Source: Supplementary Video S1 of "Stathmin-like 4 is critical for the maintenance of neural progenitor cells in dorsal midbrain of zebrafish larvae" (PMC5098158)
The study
The authors alter the level or activity of Stmn4, a microtubule destabilizer, in zebrafish embryos and examine neural progenitors and neuronal differentiation in the dorsal midbrain.

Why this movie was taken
The text cites it as the control (wildtype) recording, for comparison with embryos overexpressing CA-Stmn4, a non-phosphorylatable form; the file's own caption does not state the treatment. Live confocal time-lapse of the dorsal midbrain after heat shock, around the neural keel stage. Labelling is mosaic: red marks nuclei (mCherry); green is both doublecortin-GFP (thread-like microtubules outlining cell shape) and HuC:Kaede (a neuronal reporter, filling the cytosol). The two green signals share one channel. Single panel, dorsal view, anterior to the left; dashed lines mark the boundaries of the neural tissue; a white arrow was added by the authors. Each frame is a stack of 10 layers of 2.5 µm, one every 6 min; the clock runs from 00:00:00 to 02:00:00. Scale bar 25 µm.

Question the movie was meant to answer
How do labelled cells in the control dorsal midbrain behave over this period, in shape, position, division and green signal?

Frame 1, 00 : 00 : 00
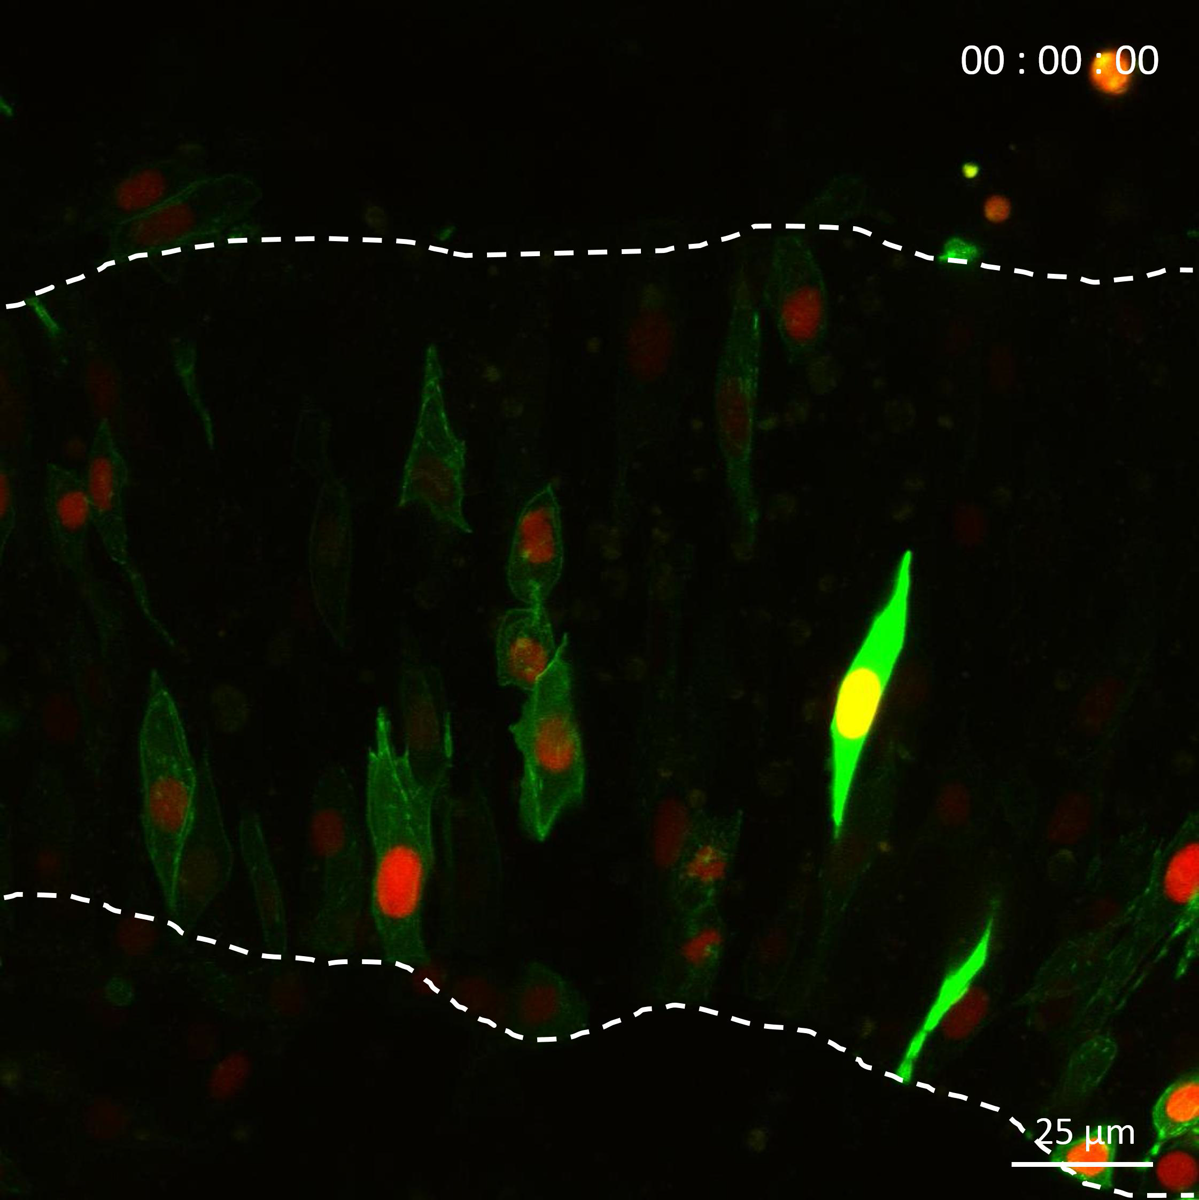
The dorsal midbrain is at the neural keel stage, when progenitors form a solid neuroepithelium in which cells from the two sides meet at the midline. In zebrafish keels generally, progenitors stretch between midline and basal margin, and most complete a division across the midline that places one daughter on each side [PMC2791883]. Microtubules support all of this: elongated shape, nuclear movement and the spindle. Stathmins such as Stmn4 destabilize microtubules and are restrained by phosphorylation, so CA-Stmn4 should escape that brake; this recording, cited as the control, shows the baseline.

Most labelled cells are now elongated across the neural tissue, with tapered processes and oval mCherry nuclei at varied depths, as expected of unsynchronized progenitors. Fine threads along their edges are probably doublecortin-GFP on microtubules.

Two divisions appear to be finishing. Near the midline, beside a broader cell, two shorter, rounder cells lie end to end with a bright microtubule strand crossing their shared boundary, probably sisters on a cytokinetic bridge. Close to one margin, two compact, jagged mCherry-positive chromatin masses sit about 14 µm apart with microtubules bunched between them. This is a telophase pair, and it lies well away from the midline.

Two slender cells are filled with intense signal, one including its nucleus. This fits HuC:Kaede and early neuronal commitment, although strong doublecortin-GFP expression cannot be excluded in the shared channel.

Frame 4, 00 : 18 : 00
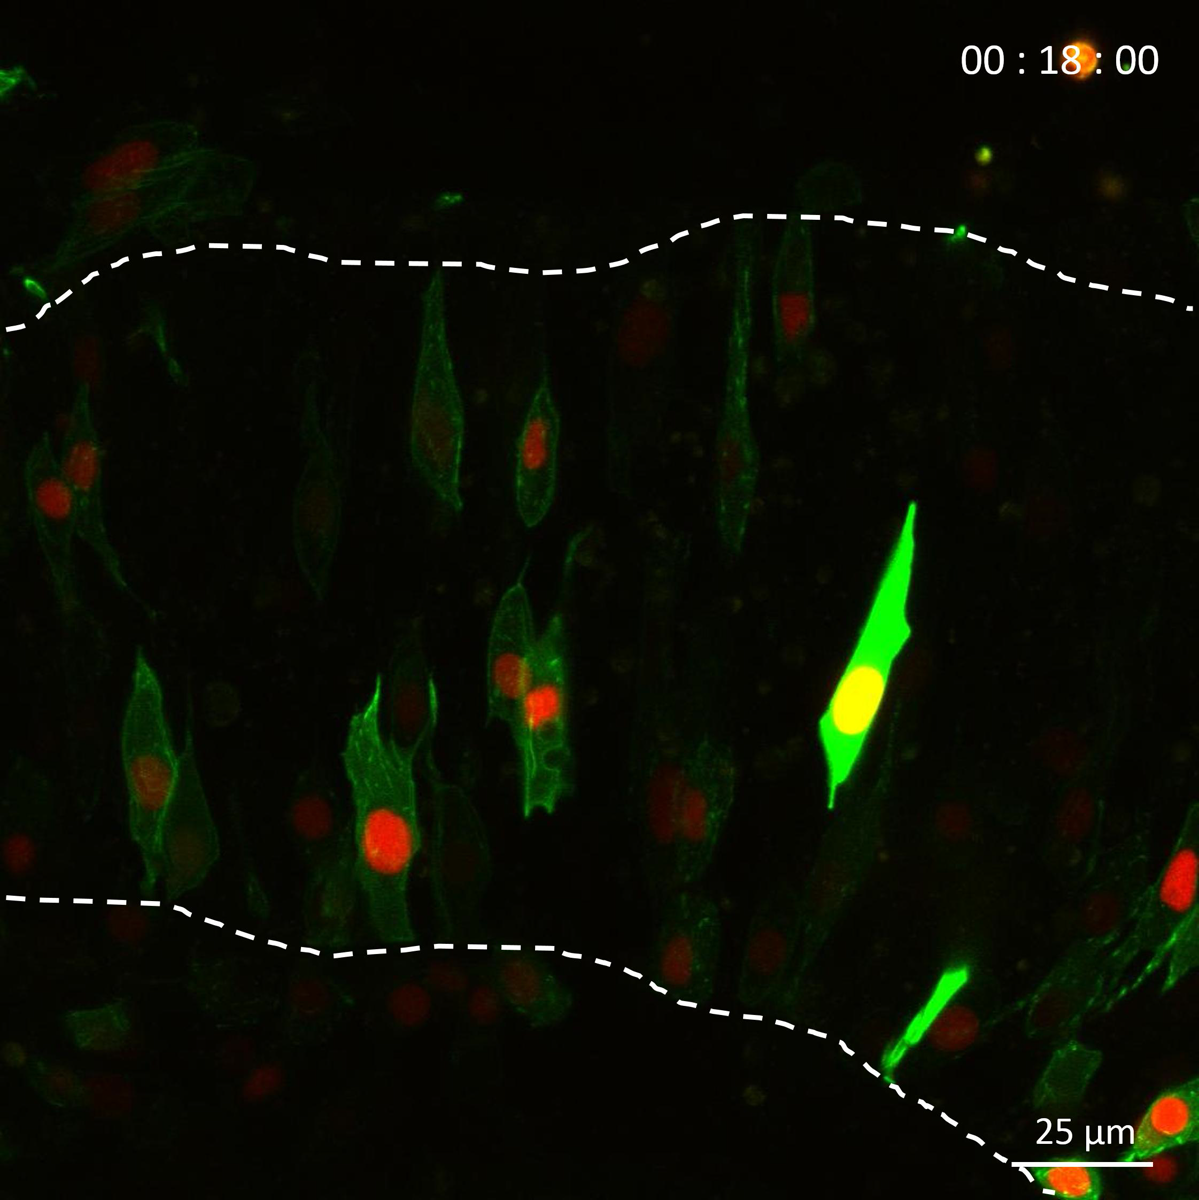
Progenitors are completing two divisions, and both can be followed. The rounder midline cells are sisters: the microtubule strand that crossed their boundary stretches into a thin cytokinetic bridge, still continuous at 12 min, and by 18 min no continuous link is visible. Their nuclei separate from about 22 to 41 µm and become smoother as both cells lengthen. In zebrafish keels, midline divisions can place daughters on opposite sides [PMC2791883]; this separation fits that process, with microtubules probably supporting re-elongation.

The telophase pair near one margin leaves mitosis in the same interval. Its jagged chromatin masses round into smooth nuclei by 12 min, and the nuclei move from about 14 to 26 µm apart as a gap opens between the two cell bodies at 18 min. Divisions in this control keel are therefore not confined to the midline.

In the broad midline cell, the nucleus becomes compact and brighter by 18 min, and a round, unlabelled void lies beside it. Chromatin condensing before mitosis, early cell death, or a nucleus indented by a vacuole or neighbour are all possible.

The intensely filled cell extends its midline process from about 29 to 37 µm beyond its nucleus and adds small side projections. Its slender neighbour shortens, by retraction or by tilting out of the stack. Neither shows a clear new onset of HuC:Kaede.

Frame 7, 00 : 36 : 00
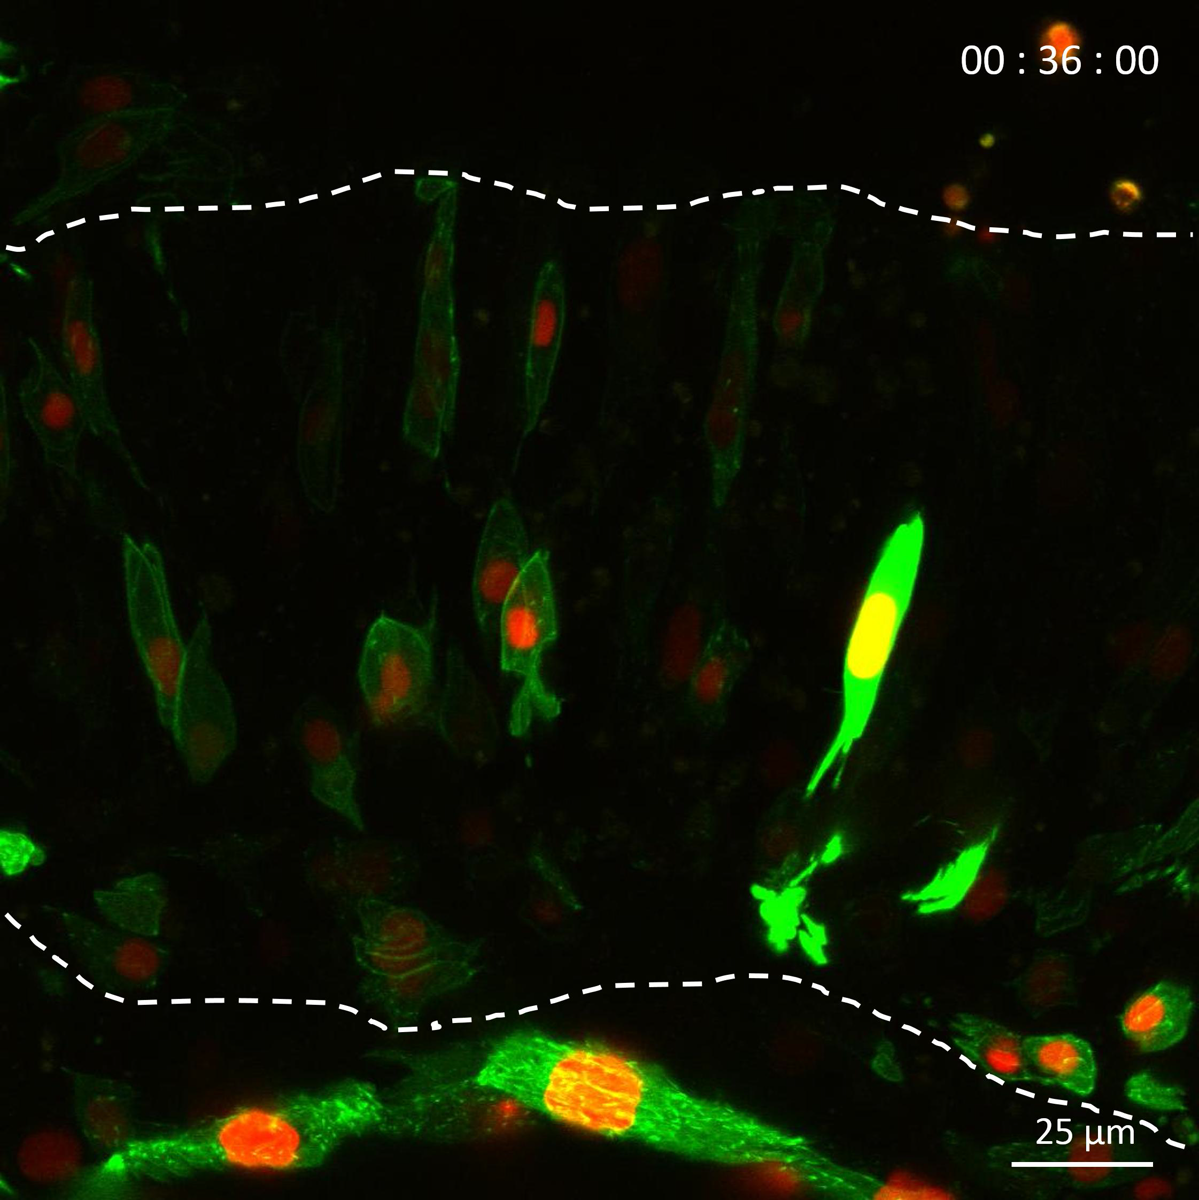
The midline sisters continue to settle as separate progenitors: their nuclei move from about 41 to 47 µm apart, and the one farther across slims and trails a fine process toward the midline. Microtubule-supported re-elongation fits this. The daughters of the marginal division also taper, keeping one point of contact through 30 min while their nuclei reach about 31 µm apart; only the inner daughter is clear at 36 min.

My suspicion that the broad midline cell was entering mitosis is not supported: its nucleus stays single, briefly showing a dark void, while its marginal end draws out into a ragged, lobed process. A larger cell nearer the margin shows two apposed nuclei at 30 min, but these are probably two overlapping cells. Its nucleus was a smooth interphase oval 6 min earlier and keeps its size when the second appears, whereas prometaphase to anaphase alone takes 7 to 12 min in zebrafish hindbrain [PMC2727499].

In the intensely filled cell, the nucleus shifts toward the midline end while the opposite process thins and forks. Its slender neighbour, still beside the same dim nucleus, now looks like a serrated triangle. A brilliant lobed structure abruptly appears beyond the fork without a visible nucleus; it may be the filled cell's endfoot. Large microtubule-rich cells outside the neural tissue appear simultaneously, so a shifted imaging plane is likelier than new HuC:Kaede expression.

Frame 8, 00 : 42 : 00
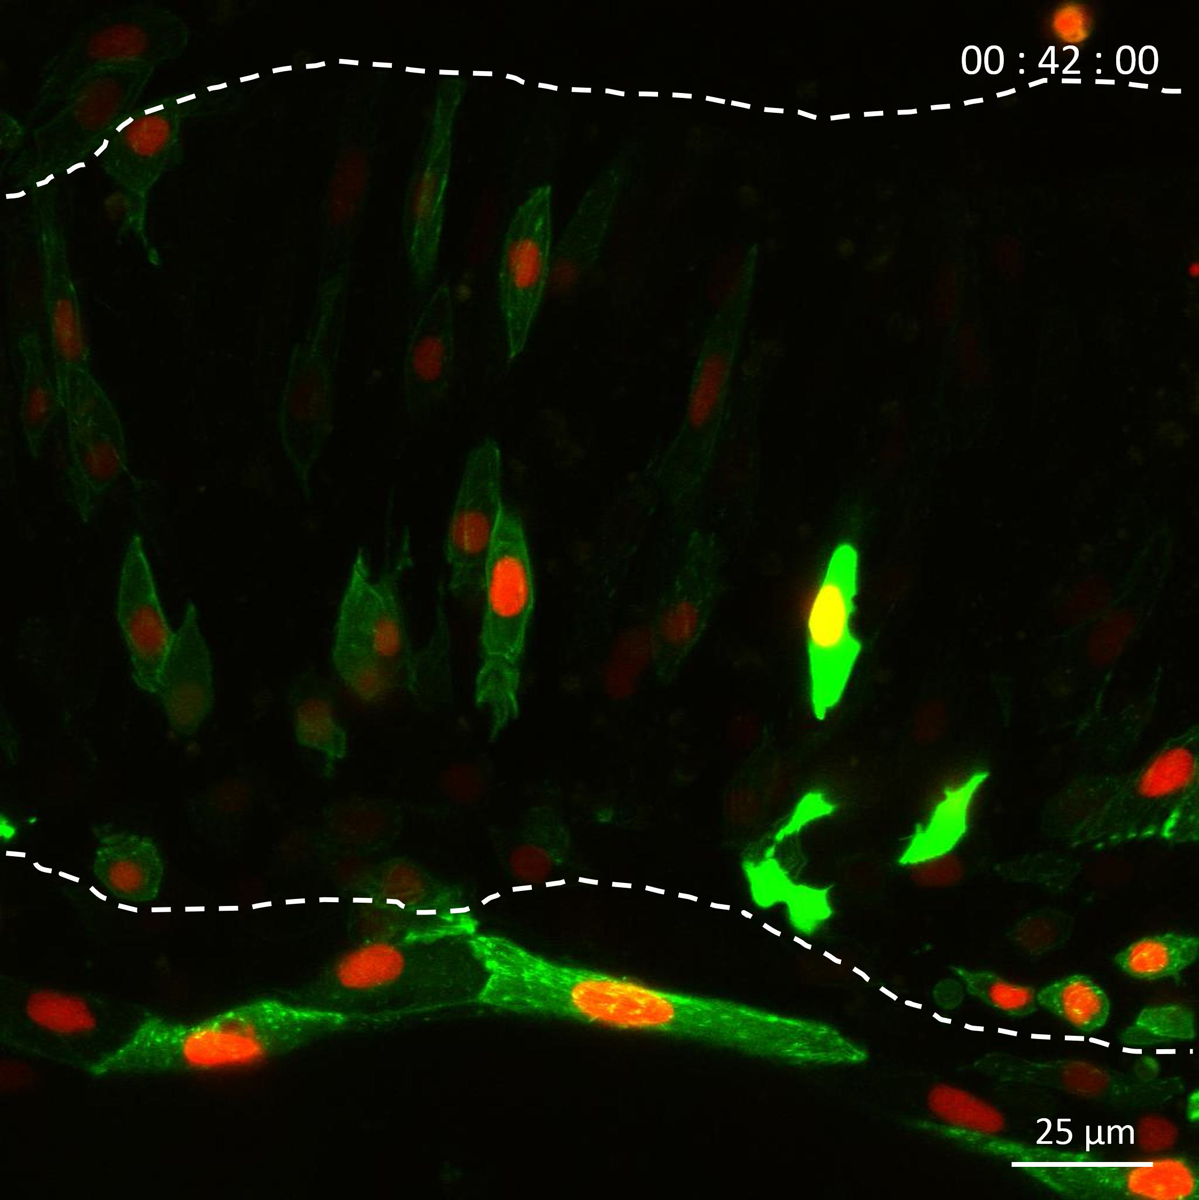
The broad midline cell is re-elongating as an interphase progenitor: its nucleus is now a smooth, bright, single oval and its body is slimmer, while the marginal end stays ragged. This weakens my earlier suggestion of cell death and fits microtubule-supported lengthening.

The intensely filled cell appears to lose its long, forked process: its visible length falls from about 52 to 31 µm, leaving a blunt end with angular side projections. Retraction is possible, but its nuclear outline also shrinks and neighbouring tissue shifts, so part of the cell has probably left the imaged depth. The lobed structure persists, its pieces now broader and more joined, still with no visible nucleus and no visible link to this cell; its identity as an endfoot remains unproven.

Near the opposite margin, one long profile with two faint nuclei now resolves into two tapered cells, which could be recent sisters or simply overlapping neighbours. No cell shows clear new HuC:Kaede expression.

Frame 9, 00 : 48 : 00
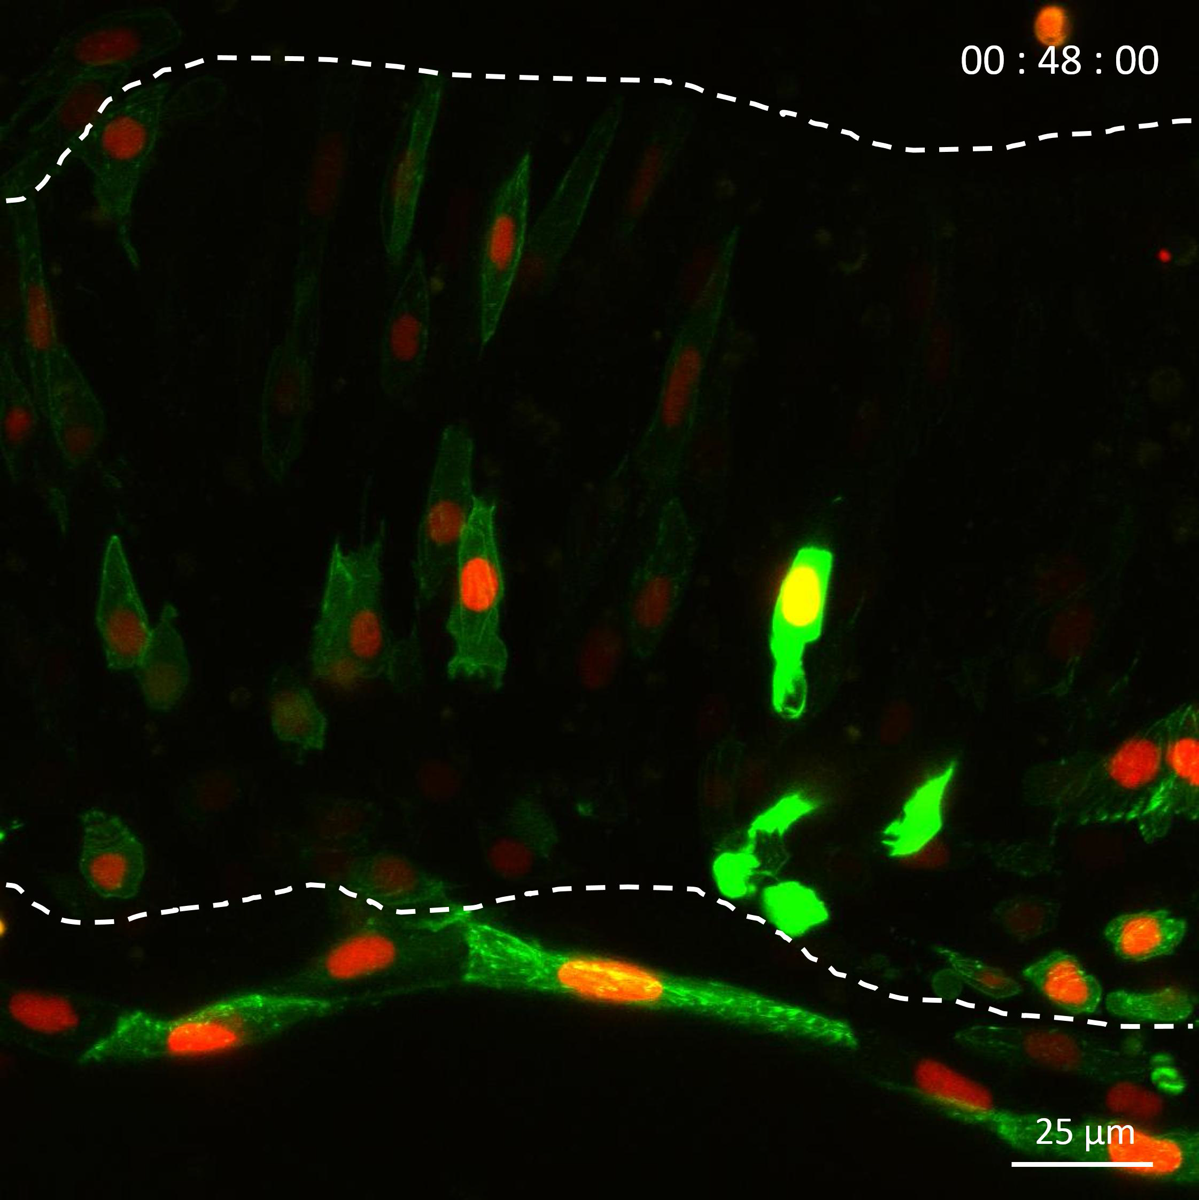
The far sister keeps moving toward its margin as a slim, tapered progenitor: it lengthens from about 30 to 33 µm, and the two sister nuclei separate slightly further, to about 51 µm. This continues the post-mitotic spreading across the keel, probably supported by microtubules, although a few micrometres could include tissue shift.

The broad midline cell does the reverse at its marginal end, where the ragged tail shortens into a wide, fringed foot while the nucleus stays a smooth oval. It is probably remodelling its leading edge, so my claim of steady re-elongation was too simple.

The intensely filled cell stays about 31 µm long, but its marginal end narrows and opens into a loop, so its edge is active rather than simply retracting. The lobed structure rounds into more distinct pieces joined by thin, veil-like strands; protrusions or early fragmentation could both explain this, and no nucleus is visible. No cell shows a clear new division or HuC:Kaede onset.

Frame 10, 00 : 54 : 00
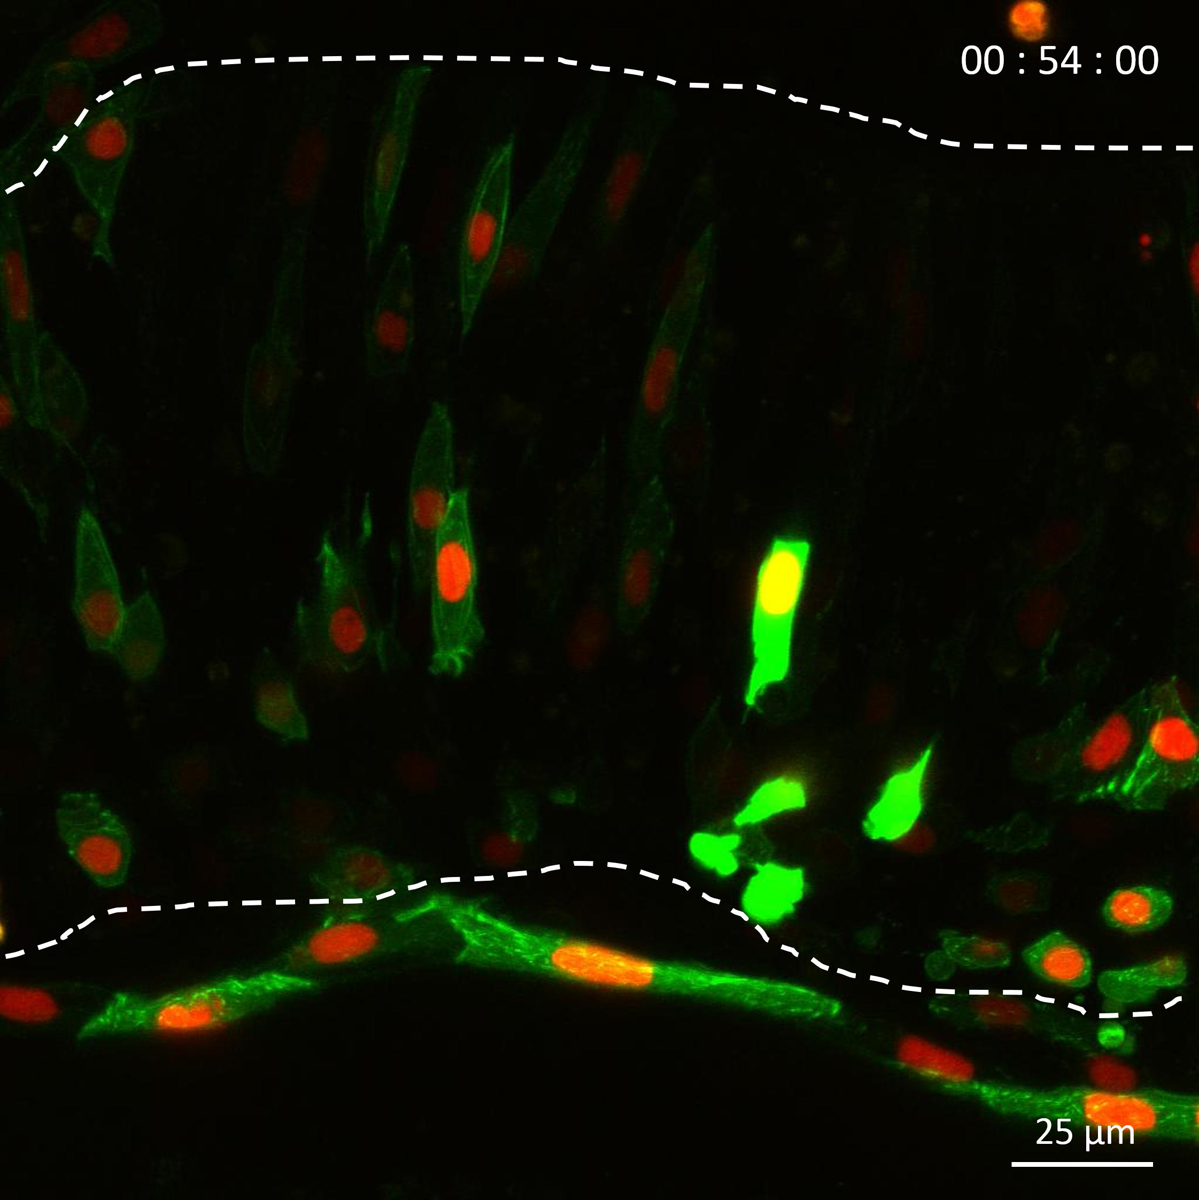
The midline sisters have paused in their spreading. Their nuclei stay about 49 to 51 µm apart and the far sister remains about 34 µm long, while labelled cells across the tissue shift together by about 4 µm, from drift or whole-tissue movement. Post-mitotic separation is therefore slowing, and individual migration cannot be read from position alone.

Local cell edges remain active. The broad midline cell narrows its fringed marginal foot into a curled tuft, supporting edge remodelling around a stable interphase nucleus. In the intensely filled cell, the terminal loop gives way to a pointed tip with a fine filament, but body length hardly changes, so the loop was probably a transient protrusion. The nearby filled triangular profile smooths its serrated edge into a teardrop.

In the lobed structure, the upper piece loses its bright connection to its neighbour and becomes compact. This modestly favours fragmentation over protrusion, although links may lie outside the stack. No cell shows a clear new division or HuC:Kaede onset.

